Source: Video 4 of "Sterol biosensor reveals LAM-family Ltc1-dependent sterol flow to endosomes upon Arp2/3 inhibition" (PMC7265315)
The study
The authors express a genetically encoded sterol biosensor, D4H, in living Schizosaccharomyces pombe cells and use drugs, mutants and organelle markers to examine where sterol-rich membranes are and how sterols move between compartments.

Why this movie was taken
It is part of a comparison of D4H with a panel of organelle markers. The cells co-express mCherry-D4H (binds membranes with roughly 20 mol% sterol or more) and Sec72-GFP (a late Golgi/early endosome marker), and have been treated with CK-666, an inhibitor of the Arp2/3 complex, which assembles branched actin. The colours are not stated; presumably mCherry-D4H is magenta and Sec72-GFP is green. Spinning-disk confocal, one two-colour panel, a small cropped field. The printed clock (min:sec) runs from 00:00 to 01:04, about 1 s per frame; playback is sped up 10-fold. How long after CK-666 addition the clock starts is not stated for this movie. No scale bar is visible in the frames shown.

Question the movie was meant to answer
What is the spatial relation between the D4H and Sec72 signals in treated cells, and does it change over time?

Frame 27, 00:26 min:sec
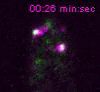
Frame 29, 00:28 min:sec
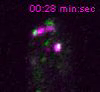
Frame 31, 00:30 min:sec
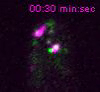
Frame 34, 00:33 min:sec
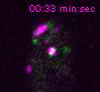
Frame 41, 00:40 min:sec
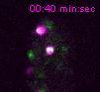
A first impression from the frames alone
A nearly stationary spot appears to pass from Sec72-only, to both markers, to D4H-only, and is then found beside the distant body. Frames: a weak Sec72 spot stays in almost the same place at about 00:26-00:29. At 00:30-00:32 a small spot carrying both markers occupies that place, and from 00:33 a faint D4H spot with little Sec72 is there or slightly displaced. By about 00:38 a faint D4H spot lies just beside the distant body. The notes do not describe this. Inference: a Sec72 compartment could gain sterol-rich membrane and then lose Sec72, or a small carrier could shuttle toward the distant body. Compartment maturation by marker exchange is known for the yeast Golgi, but a change this fast would be unusual. Faint unrelated objects crossing the same place through focus would look the same.

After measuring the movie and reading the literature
Small Sec72 and sterol spots meet, then part
In one drug-treated fission yeast cell, a faint Golgi-marked spot and a faint sterol-marked spot seen apart at first share one place for about three seconds before only the sterol signal remains, which is better read as two small bodies meeting than as one body changing identity.

Blocking Arp2/3 with CK-666 sends the sterol probe D4H from the plasma membrane to internal bodies, which the paper says briefly overlap the late Golgi marker Sec72 and separate again. The lead proposes something stronger: one small spot changing from Sec72 to both to D4H. This is one event in one cell, without depth information.

The core is in the pixels. Near (47,41), Sec72 stands at 7-12 times noise without D4H in frames 27-30. Both channels peak within 1 px in frames 31-33. D4H remains in frames 34-38 while Sec72 fades. Compression can turn a pure green spot grey, but the matching moment in Fig. 3C shows a faint dot in both separate panels, so I accept both markers there.

The identity claim fails on what is beside the spot. Frame 26 already has both markers 1.5 px apart. In frames 27 and 29 a separate D4H-only spot lies about 6 px from the Sec72 spot. The figure panel matching frame 27 agrees: a faint D4H dot and a faint Sec72 patch sit at different places (read by eye). D4H then appears at the Sec72 spot in frame 31. The link through frame 30, where the D4H spot is not detected, is inferred. The final step toward the distant body rests on peaks of 3.9 and 3.2 only.

Order statistics do not settle it. A short forward order occurs in 20-49% of time-shifted controls, and real data give forward tracks in 9 of 12 settings and reverse in 5. Against my reading, the long order of this event occurs in only 0-9% of shifts. It was defined after seeing the event and survives in 3 of 12 settings. I had also thought overlap was above chance (40% against 7%). That excess disappears when grey spots are dropped, but true double spots are grey too, so the test is uninformative.

The best account, about 70%, is two small bodies meeting within the resolution limit and parting, or one fading or leaving focus. The source already reports this for the large body in the same movie. Contact and detachment at the yeast TGN is also known (PMC10361720), and Sec7 compartments mature over minutes (PMC6703704). Whether the bodies touch, exchange membrane or only cross in depth is untested. The Syb1 movie, apparently misnamed V7, shows a D4H spot beside a Syb1 dot with no conversion of that dot. I score this low.

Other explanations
1. One compartment gains sterol-rich membrane and loses Sec72 (about 10%). FOR: stays within about 3 px in frames 27-33; long order rare in shifted data (0-9%, a check, post hoc). AGAINST: separate D4H spot in frames 27 and 29 and both markers together in frame 26; in the forward/reverse count the outcome depends on settings: short forward in 9 of 12 settings, short reverse in 5 of 12, loose counts 7 and 7.
2. Unrelated objects crossing at different depths without contact (about 15%). FOR: no depth information; weak spots are short-lived. AGAINST: 40-41% of weak D4H peaks lie within 2 px of a Sec72 peak against about 7% shifted. But this excess vanishes when grey spots are removed (3.6% against 3.7%); since true double spots are also grey, the test cannot tell contact from codec colour loss.
3. Compression makes the both-marker phase (about 5%). FOR: the CRF test and the vanishing excess. AGAINST: separate figure panels show both signals.
4. Carrier moving to the distant body: not established (z 3.9 and 3.2).

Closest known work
PMC7265315 (source, opened in passages): same movie, transient D4H-Sec72 overlap then separation, for the large body. Nearest known; what is left is only that a small spot in the same movie does likewise.
PMC10361720 (opened in passages): budding yeast, Vps21 endosomes attach to the Tlg2 sub-compartment beside Sec7 for tens of seconds and detach; other markers, no sterol probe.
PMC6703704 (opened in passages): budding yeast Sec7 compartments live a few minutes with ordered marker recruitment; the conversion model, protein markers in 4D.
PMC6504898 (listing only): cargo stays in the cisterna during maturation.

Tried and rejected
Fixed-window maps gave 7 forward and 3 reverse windows but counted events repeatedly; replaced by linked tracks with time-shift control, then tested at 12 settings, which showed it is setting-dependent. Overlap above chance was dropped as evidence because it does not survive the colour filter, a filter that is itself circular. Bleaching: mean red stayed 25-28, green fell 13.5 to 9.5 over the movie, too slow to explain the loss. Real codec setting unknown.

